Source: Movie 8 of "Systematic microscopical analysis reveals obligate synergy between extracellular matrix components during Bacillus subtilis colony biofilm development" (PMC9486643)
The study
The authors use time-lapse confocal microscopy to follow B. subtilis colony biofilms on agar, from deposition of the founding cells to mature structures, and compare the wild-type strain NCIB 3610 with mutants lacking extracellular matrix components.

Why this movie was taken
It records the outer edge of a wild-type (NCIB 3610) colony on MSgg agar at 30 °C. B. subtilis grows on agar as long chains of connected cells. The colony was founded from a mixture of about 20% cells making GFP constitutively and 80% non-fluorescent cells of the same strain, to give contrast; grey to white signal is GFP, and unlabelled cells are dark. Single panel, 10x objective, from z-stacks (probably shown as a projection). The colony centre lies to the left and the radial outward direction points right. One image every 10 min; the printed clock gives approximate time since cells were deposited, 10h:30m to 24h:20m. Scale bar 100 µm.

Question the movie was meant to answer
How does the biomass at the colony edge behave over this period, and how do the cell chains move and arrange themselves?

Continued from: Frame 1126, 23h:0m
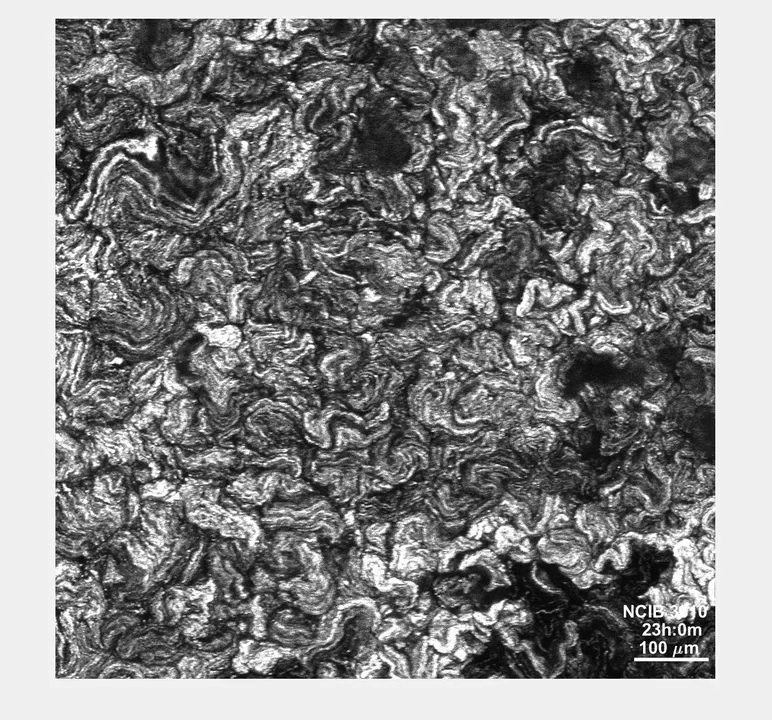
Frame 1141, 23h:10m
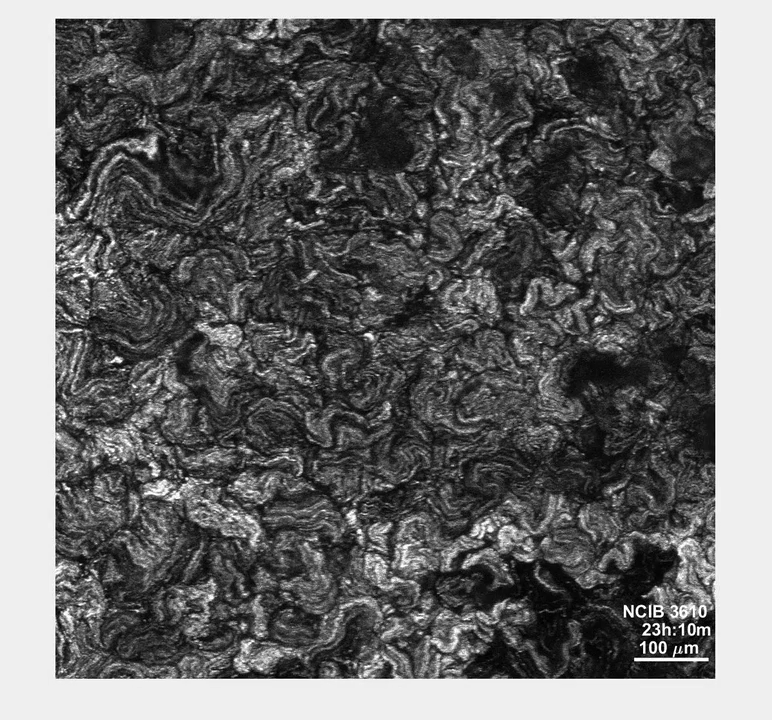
The packed chains keep their arrangement over these 10 minutes, so growth adds too little length in one step to refold a bundle visibly. The M-shaped mid-field fold and the bright rim beside the outermost hazy patch shift outward by perhaps 3–4 µm. That is near the limit of measurement but compatible with the earlier creep of about 0.4 µm/min, with each bundle carried along by its neighbours.

GFP signal falls across the field, yet the same strands remain traceable. This is too fast for growth to dilute a stable protein and too widespread for local lysis, so imaging or focus is again the likely cause.

The dim patches keep nearly the same outlines and gain no clear new member. Their contrast with neighbouring chains falls only because those chains dim too, so this is not recovery. Whatever formed the patches, whether a height shift, burial or cell loss, made no visible progress here.

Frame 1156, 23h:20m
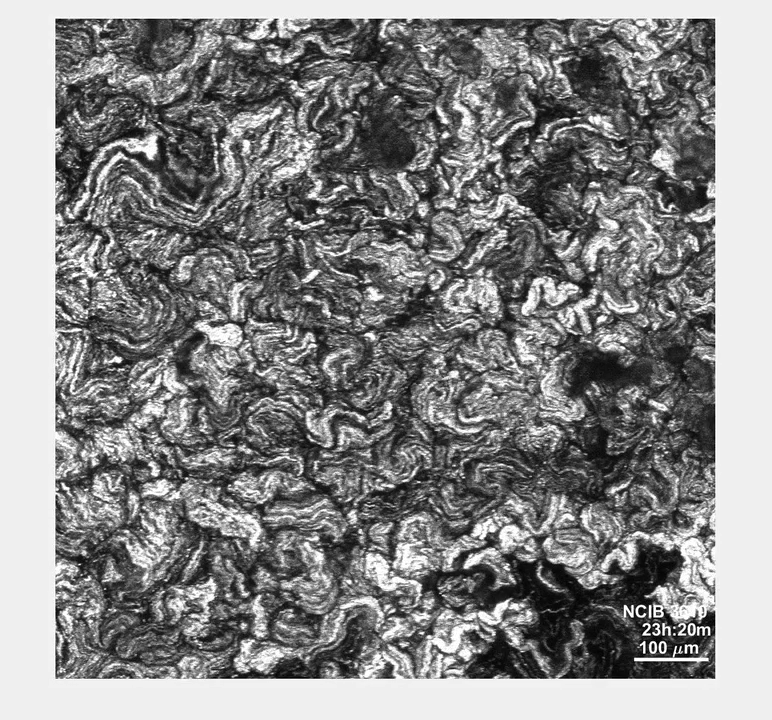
The packed chains hold their arrangement over these 10 minutes. The M-shaped fold, the coiled bundles around it and the bright rim beside the outermost hazy patch keep their curves and neighbours. The outer chains shift outward by about 3 µm while those nearest the centre do not advance, so the slow, graded creep continues, with each bundle carried along by its neighbours.

GFP signal rebounds in the same strands, too fast for new synthesis of a stable protein, so the previous drop was most likely an imaging fluctuation and not a loss of cells.

The rebound does separate two kinds of dim area. Inside the wedge, thin labelled strands return sharply against dark surroundings, as expected of mostly unlabelled biomass in focus. Several outer patches instead brighten only as a smooth haze without strand detail, which fits labelled chains lying outside the sampled planes, perhaps lifted by early wrinkling. GFP released by lysis or burial under other chains could look similar. The patch outlines do not spread.

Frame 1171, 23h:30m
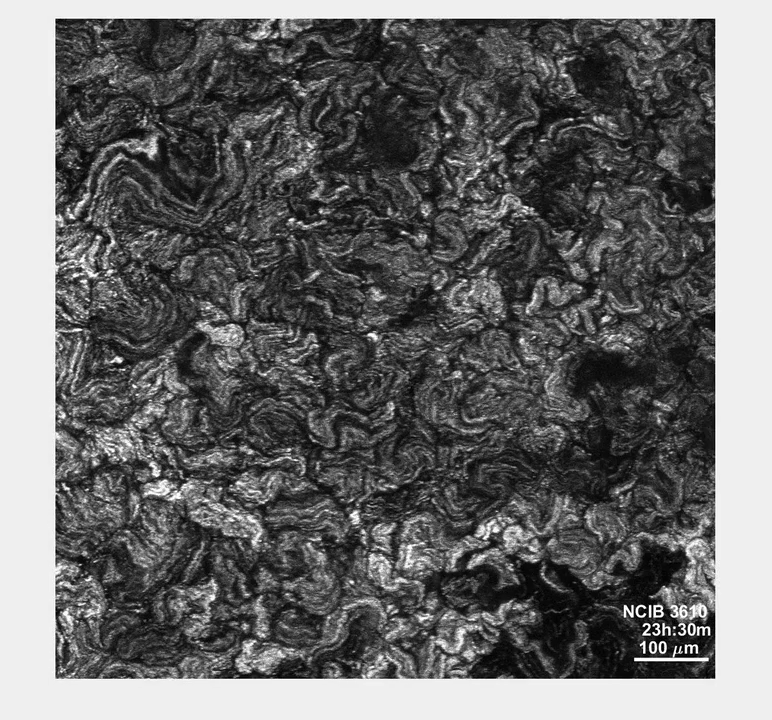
The packed chains hold their arrangement, so any growth over these 10 minutes adds too little length to refold a bundle visibly. The M-shaped fold, the S-bends around it and the bright rim beside the outermost hazy patch keep their curves and neighbours. Any outward shift is at most a few micrometres, compatible with the earlier slow creep but not a test of it.

GFP signal falls again in the same strands, too fast for dilution of a stable protein and too widespread for local lysis, so imaging or focus remains the likely cause. The drop is not quite even: bundles toward the colony centre and along the wedge stay relatively bright, while many mid-field and outer ones dim more. A mass of uneven height would respond this way to a small focus shift, though this is a guess.

The outer dim patches look darker because their haze fades too; their edges show no clear advance.

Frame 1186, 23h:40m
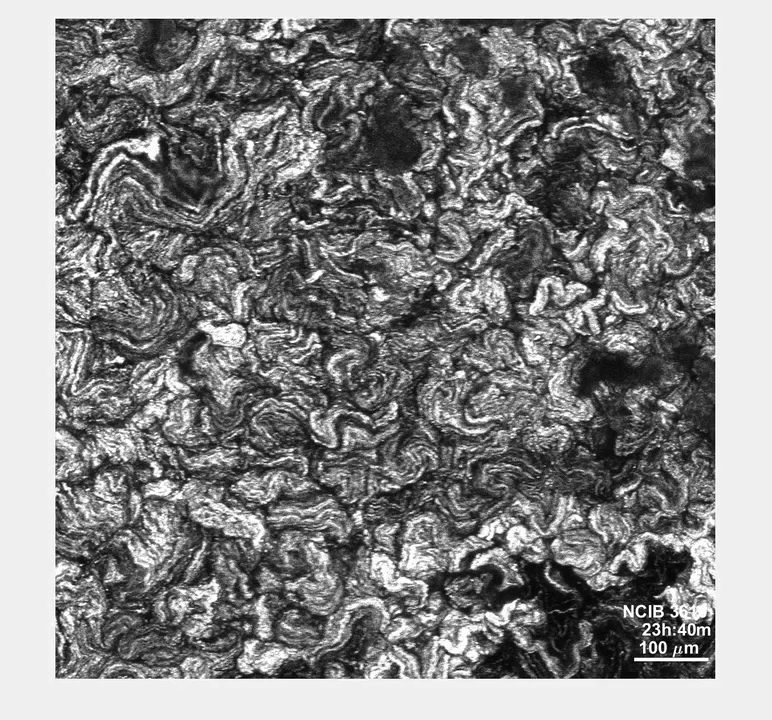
The chains keep their arrangement while the outer biomass creeps outward. The bright rim beside the outermost hazy patch, and the labelled bundle on the inner side of the large dark patch, each shift by roughly 5 µm. Folds nearer the centre barely move. That fits growth throughout the mass pushing the outer chains farthest, though one step is close to the limit of measurement. No new fold or slippage appears between bundles.

GFP signal rebounds in the same strands, again too fast for synthesis of a stable protein, so focus or imaging remains the likely cause.

As signal returns, the dim areas again behave differently. Beneath the bright double arch among the outer chains, fine labelled strands become traceable, so intact chains persist in at least part of that dim zone. Several other patches stay featureless while bundles at their edges brighten. Those chains probably lie outside the sampled planes, perhaps through early wrinkling, but burial or local lysis cannot be excluded. The patches drift with their neighbours and do not clearly spread.

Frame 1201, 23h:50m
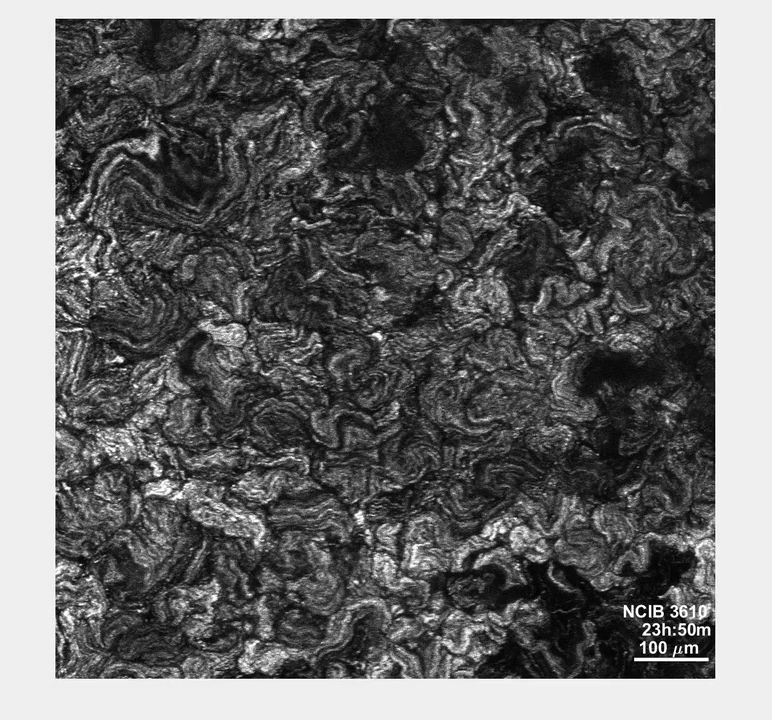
The packed chains hold their arrangement, so any growth in these 10 minutes adds too little length to refold a bundle visibly. The M-shaped fold among the outer chains, the double arch and the curved bundle on the inner side of the large dark patch keep their bends and neighbours. Any outward shift is at most a few micrometres, compatible with the slow creep but not a test of it.

GFP signal falls again in the same strands, too fast for dilution and too widespread for lysis. As at 23h:30m, bundles toward the colony centre dim less than outer ones. That repeat favours a small focus change across a mass of uneven height, though this remains a guess.

The strands beneath the double arch, traceable 10 minutes ago, fade again; since nearby bundles dim too, this is no evidence that those chains were lost. The dark patches look broader mainly because their hazy margins fade, so real spreading cannot be claimed.

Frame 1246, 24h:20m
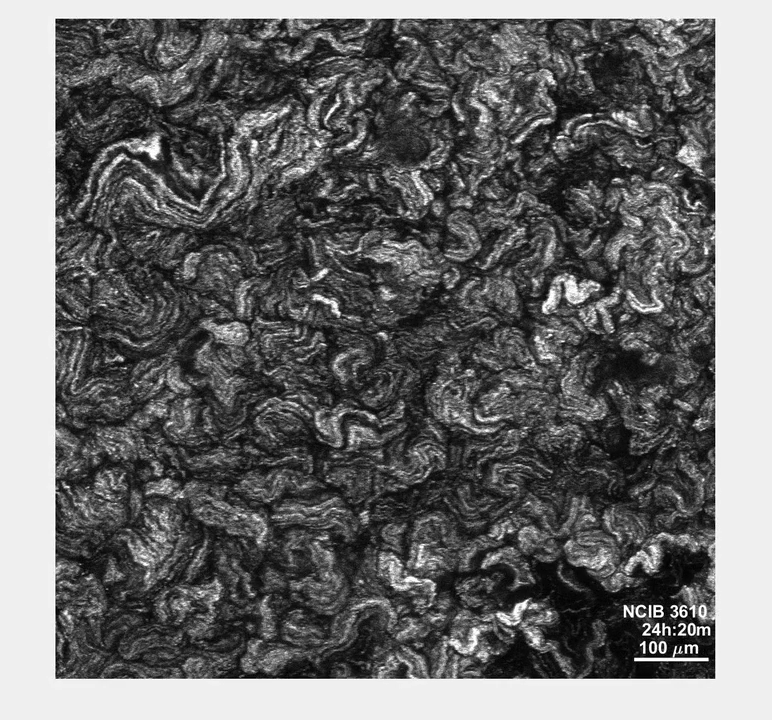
The outer biomass keeps creeping outward as a connected mass: the M-shaped fold shifts by about 10–15 µm in 30 minutes (roughly 0.4 µm/min), while bundles nearest the centre barely move. Neighbours and bends are kept, so slow growth throughout the mass, not individual motility, probably still carries the chains.

The GFP changes are no longer just field-wide. By 24h:20m many outer chains are brighter while inner bundles are dimmer, and this pattern has alternated between successive images. Stable GFP cannot change that way through growth, but slightly different sampled heights across an uneven mass would do it.

Inside the dim zone beside the M-shaped fold, a hairpin of labelled strands becomes clear, and other outer patches partly fill in. Intact chains therefore persist there, favouring height differences, perhaps early wrinkling, over lysis. The earlier suggestion of cell loss is weakened for these patches, though not excluded for those still featureless.

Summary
*B. subtilis* daughters stay joined after division, so elongation lengthens whole chains, and chains crowded by neighbours, matrix or agar friction bend into folds. At 10h:30m the rim is a sheet of folded, lobed bundles. It advances at about 4 µm/min (3.5–4.5) and leaves view by about 13h:50m. Outward speed rises almost evenly across a zone several hundred micrometres wide behind the border, so growth throughout that zone helps push the rim outward.

By 14h:10m outer chains move faster than inner ones, which draws some bundles into radial strands while inner bundles crumple. Between about 14h:30m and 17h:00m the flow reverses its grading: outer chains nearly stall while biomass nearer the centre keeps moving at about 0.4 µm/min. The strands between are compressed by roughly 10% and buckle, in a band that moves outward. By 17h:50m short, tight folds fill the field. From about 19h:50m to 24h:20m outer bundles creep outward at 0.4–0.5 µm/min and those nearest the centre at less than 0.1 µm/min, and neighbours largely stay together. Two dim patches arise at 17h:40m and more among the outer chains from about 22h:20m. Strands that vanish and return in some of them favour height differences over lysis. The rapid field-wide flicker scales bright and dark areas alike, and early on bare agar too, so it is an imaging effect; only late in the movie do inner and outer chains also change differently.

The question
The movie answers this partly. It clearly shows the edge expanding as a connected sheet that is displaced collectively (10h:30m–13h:50m). Chains first lie in looped bundles, are then partly aligned radially by outward flow (around 14h:10m), and finally are compressed and buckled into dense folds (14h:30m–17h:50m). Slow, graded creep follows, with neighbours kept (19h:50m–24h:20m). No labelled cells appear ahead of the rim, and bundles keep their neighbours, so growth-driven displacement explains the motion better than individual motility.

The border is out of view after about 13h:50m, so later edge behaviour is unknown. The probable projection cannot show stacking or wrinkling, and growth, friction and matrix forces were not measured.

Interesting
1. Biomass keeps stretching long after the front passes: between 19h:50m and 24h:20m it lengthens radially by about 20%. Over the same hours an *epsH* mutant in the study's related movies hardly moves and a *tapA* mutant does not stretch, though those fields may lie elsewhere in the colony. Matrix production or swelling is therefore a serious alternative to chain growth; *B. subtilis* biofilms have been described as swelling gels (PMC12934947). I am confident of the motion, less of the cause. Local growth arrest and a growth-rate reporter would test it.

2. Dim patches arise among labelled chains, travel with them, and in the longest-lived inner one strands vanish and return within 10–20 minutes. They are probably early wrinkles or height changes (moderate confidence); burial or local death remains possible where no strands return. Height maps from the z-stacks, plus a dead-cell stain, would separate these.

3. The distance over which chains keep one direction halves between 14h:10m and 18h:00m, from about 22 to 11 µm, then stays nearly constant although the sheet keeps stretching. Folding may stop because compression is relieved, or because maturing matrix locks the folds in place (low confidence). Measuring fold length and local stiffness over time in wild type and in *eps* and *tasA* mutants would test this.

